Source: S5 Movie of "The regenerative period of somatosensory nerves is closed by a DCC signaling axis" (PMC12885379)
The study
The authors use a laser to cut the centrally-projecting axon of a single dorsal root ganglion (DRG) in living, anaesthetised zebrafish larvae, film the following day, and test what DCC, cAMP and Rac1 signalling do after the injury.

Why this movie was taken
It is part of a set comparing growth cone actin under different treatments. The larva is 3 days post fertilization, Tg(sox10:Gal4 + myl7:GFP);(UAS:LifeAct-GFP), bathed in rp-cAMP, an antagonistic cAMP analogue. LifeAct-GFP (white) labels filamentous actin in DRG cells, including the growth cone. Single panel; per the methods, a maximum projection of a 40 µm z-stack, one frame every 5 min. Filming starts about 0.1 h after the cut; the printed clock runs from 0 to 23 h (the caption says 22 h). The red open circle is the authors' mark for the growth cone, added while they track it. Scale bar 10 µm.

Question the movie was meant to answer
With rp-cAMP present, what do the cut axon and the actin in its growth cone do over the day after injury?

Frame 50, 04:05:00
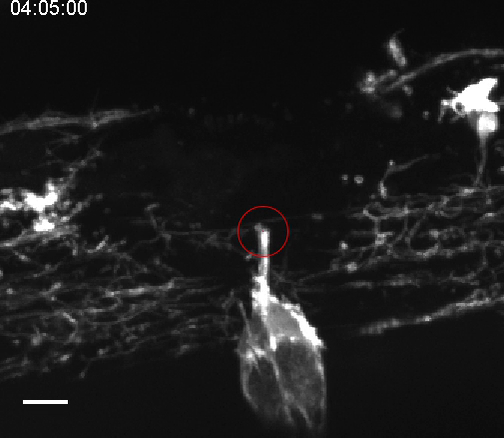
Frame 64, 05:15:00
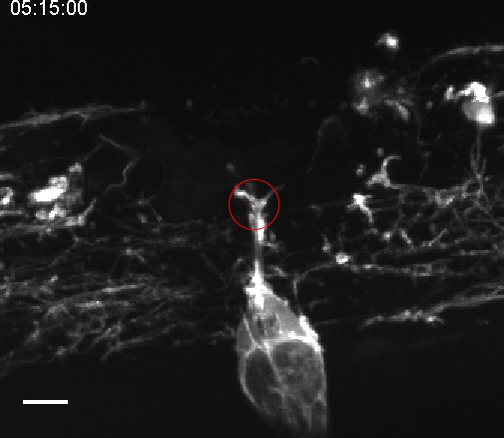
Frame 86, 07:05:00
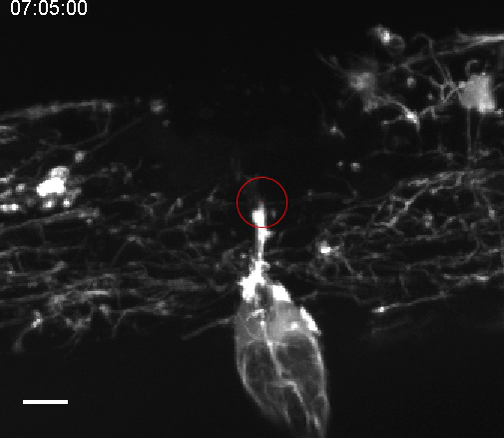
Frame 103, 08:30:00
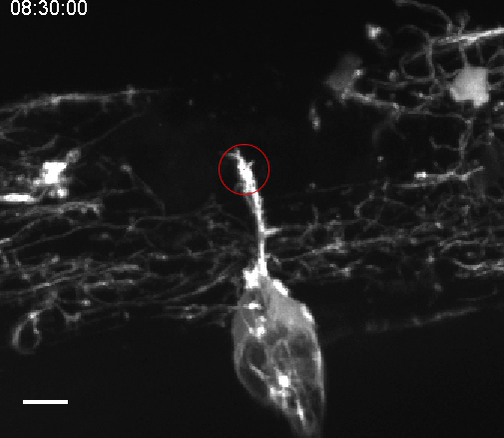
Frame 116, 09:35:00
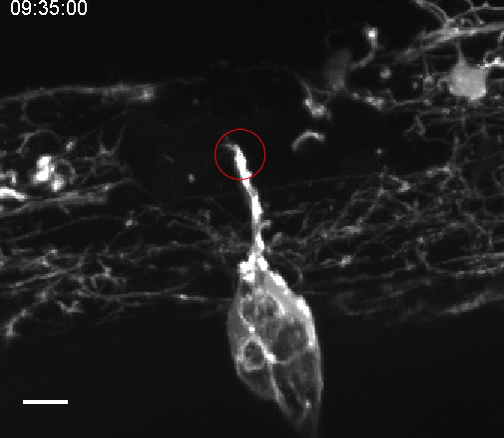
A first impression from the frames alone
A faint thin process survives growth-cone collapse and lies on the path of the main regrowth burst. From about 04:20 a dim process reaches dorsally beyond the F-actin-rich end. The bright fork collapses by 07:05, but a dim extension on much the same line is still seen at 07:05-07:10, and the bright end then rebuilds along it and gains about 11 µm by 08:30. Large F-actin heads at 05:50, 10:40 and 19:35 bring little gain. Regrowth may therefore depend on a retained adhesive or microtubule-filled track, with bright actin following rather than leading. Under rp-cAMP, actin assembly seems to be separated from advance.

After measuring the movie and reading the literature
Faint tip outlasts bright actin, then refills
In one regrowing sensory axon, and similarly in one of five other movies, bright actin left the tip while dim material remained ahead of it and then returned there, but whether this matters for regrowth is untested.

The tests that would decide the reader's idea cannot be run on this file: single planes, a membrane or microtubule marker, and cutting the faint process. What follows is what one projected LifeAct movie shows, plus five others.

A cut sensory axon in rp-cAMP puts out a dim process ahead of its bright actin-rich end. It is absent up to 04:15, appears at 04:20-04:25 and reaches furthest at 04:55-05:45. It joins the tip but is not a steady thread: it changes shape from frame to frame and has nearly faded at 06:30-06:35 before it reappears.

Between 06:40 and 07:10 the bright end withdraws while dim material remains in front. At 07:10 this is mainly a cap 3.6-4.7 µm wide on a 2.4-2.9 µm shaft, far dimmer than the shaft. That it is the axon's own low-actin tip is inference. By one threshold the dim tip also drops back at 07:05-07:10, so it did not wholly hold its place.

The burst needs correcting. The field drifts dorsally at about 0.4 px per frame. With drift removed, the bright end stood at 8.4 µm at frame 66, 1.0 µm at 87, 7.4 µm at 97 and 12.4 µm at 103. Of the 10.4 µm gained from 07:05 to 08:30, about 6.4 µm regains lost ground. A faint process leads during this recovery (07:15-07:35). During entry into new ground no sustained process is measured (lead 0.4-1.3 µm at 07:55-08:15), but a thin filament is visible at 08:15, just before the largest step, and the measure missed it. A newly extended filopodium may therefore lead; a retained track is not shown.

The fade and refill recurs in 1 of 5 other movies (S11), giving 2 of 6 axons and 2 of 3 with rp-cAMP. In S10 a long filament never became the growth cone. The DMSO and dcc+/- frames viewed closely showed no such episode, but movies were only partly searched, so no drug effect can be claimed.

The paper already assigns filopodia to navigation and long actin heads to the DREZ. The nearest earlier work, PMC6996490, reports cycling actin states in the same injured axon. Large heads with little advance are therefore expected at the DREZ; the 05:50 fork falls earlier and is better called a pause, by inference. What I did not find described, with Fig 6 and S2 Fig unopened, is the dim tip that outlasts actin withdrawal. Its main use is as a caution when a LifeAct edge is taken as the axon tip.

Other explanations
(a) A retained adhesive or microtubule track on which the burst depends (about 10%). For: bright actin follows dim material at 88-92; the burst ends within a few µm of the earlier process line; a filament is present at frame 100; lead and advance correlate positively. Against: the process is not continuous in time (weak at 79-80 and 93-94, 96-98), its furthest line at frame 60 lies left of the burst path, and the S10 filament led to no advance. Severing and a microtubule marker are the needed tests and cannot be run on this file.
(b) A second axon or glial process of the same ganglion ahead (about 12%). For: sox10:Gal4 labels DRG cells generally, and several neurites leave the ganglion in S3. Against: joined to the cap, and changes with this tip. Needs single planes, not available.
(c) Projection or drift artefact (about 3%). Drift of 0.4 px/frame cannot make a 6-7 µm retraction and refill.

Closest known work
Nearest: PMC6996490 (opened): DRG axotomy at 3 dpf with LifeAct every 5 min; actin in the regrowing cone cycles between concentrated, transitional and dispersed states, and Taxol aids re-entry. Same axon, marker and cycling; left as new is only a dim tip seen ahead of a withdrawing actin core and refilled, in 2 of 6 axons.
PMC12885379 (source, opened): filopodia in navigation, long actin heads at the DREZ.
PMC6362287 (opened): uninjured pioneer axons; filopodia-like extensions, then concentrated actin while stalled up to 100 min at the DREZ, then filopodia again.
PMC4870373 (opened): large Aplysia growth cones in culture advance slowly.
Searches 27, 28, 34 and 35 showed no title or opening describing this exact event; other hits were not opened.

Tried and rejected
Connected-component tip tracks: unreliable, broken by shaft dips and the red circle. Row-profile tip: fails at 61, 101, 102 and misses the visible filament at frame 100, so its low lead values are not used as proof of absence. Summed 4-frame drift replaced by direct long-lag registration. Lead-advance correlation: positive at every threshold, rejected as evidence either way because of failed detections and recovery after retraction. Circle intensities in S10 and S11 follow the authors' chosen tip: descriptive only.

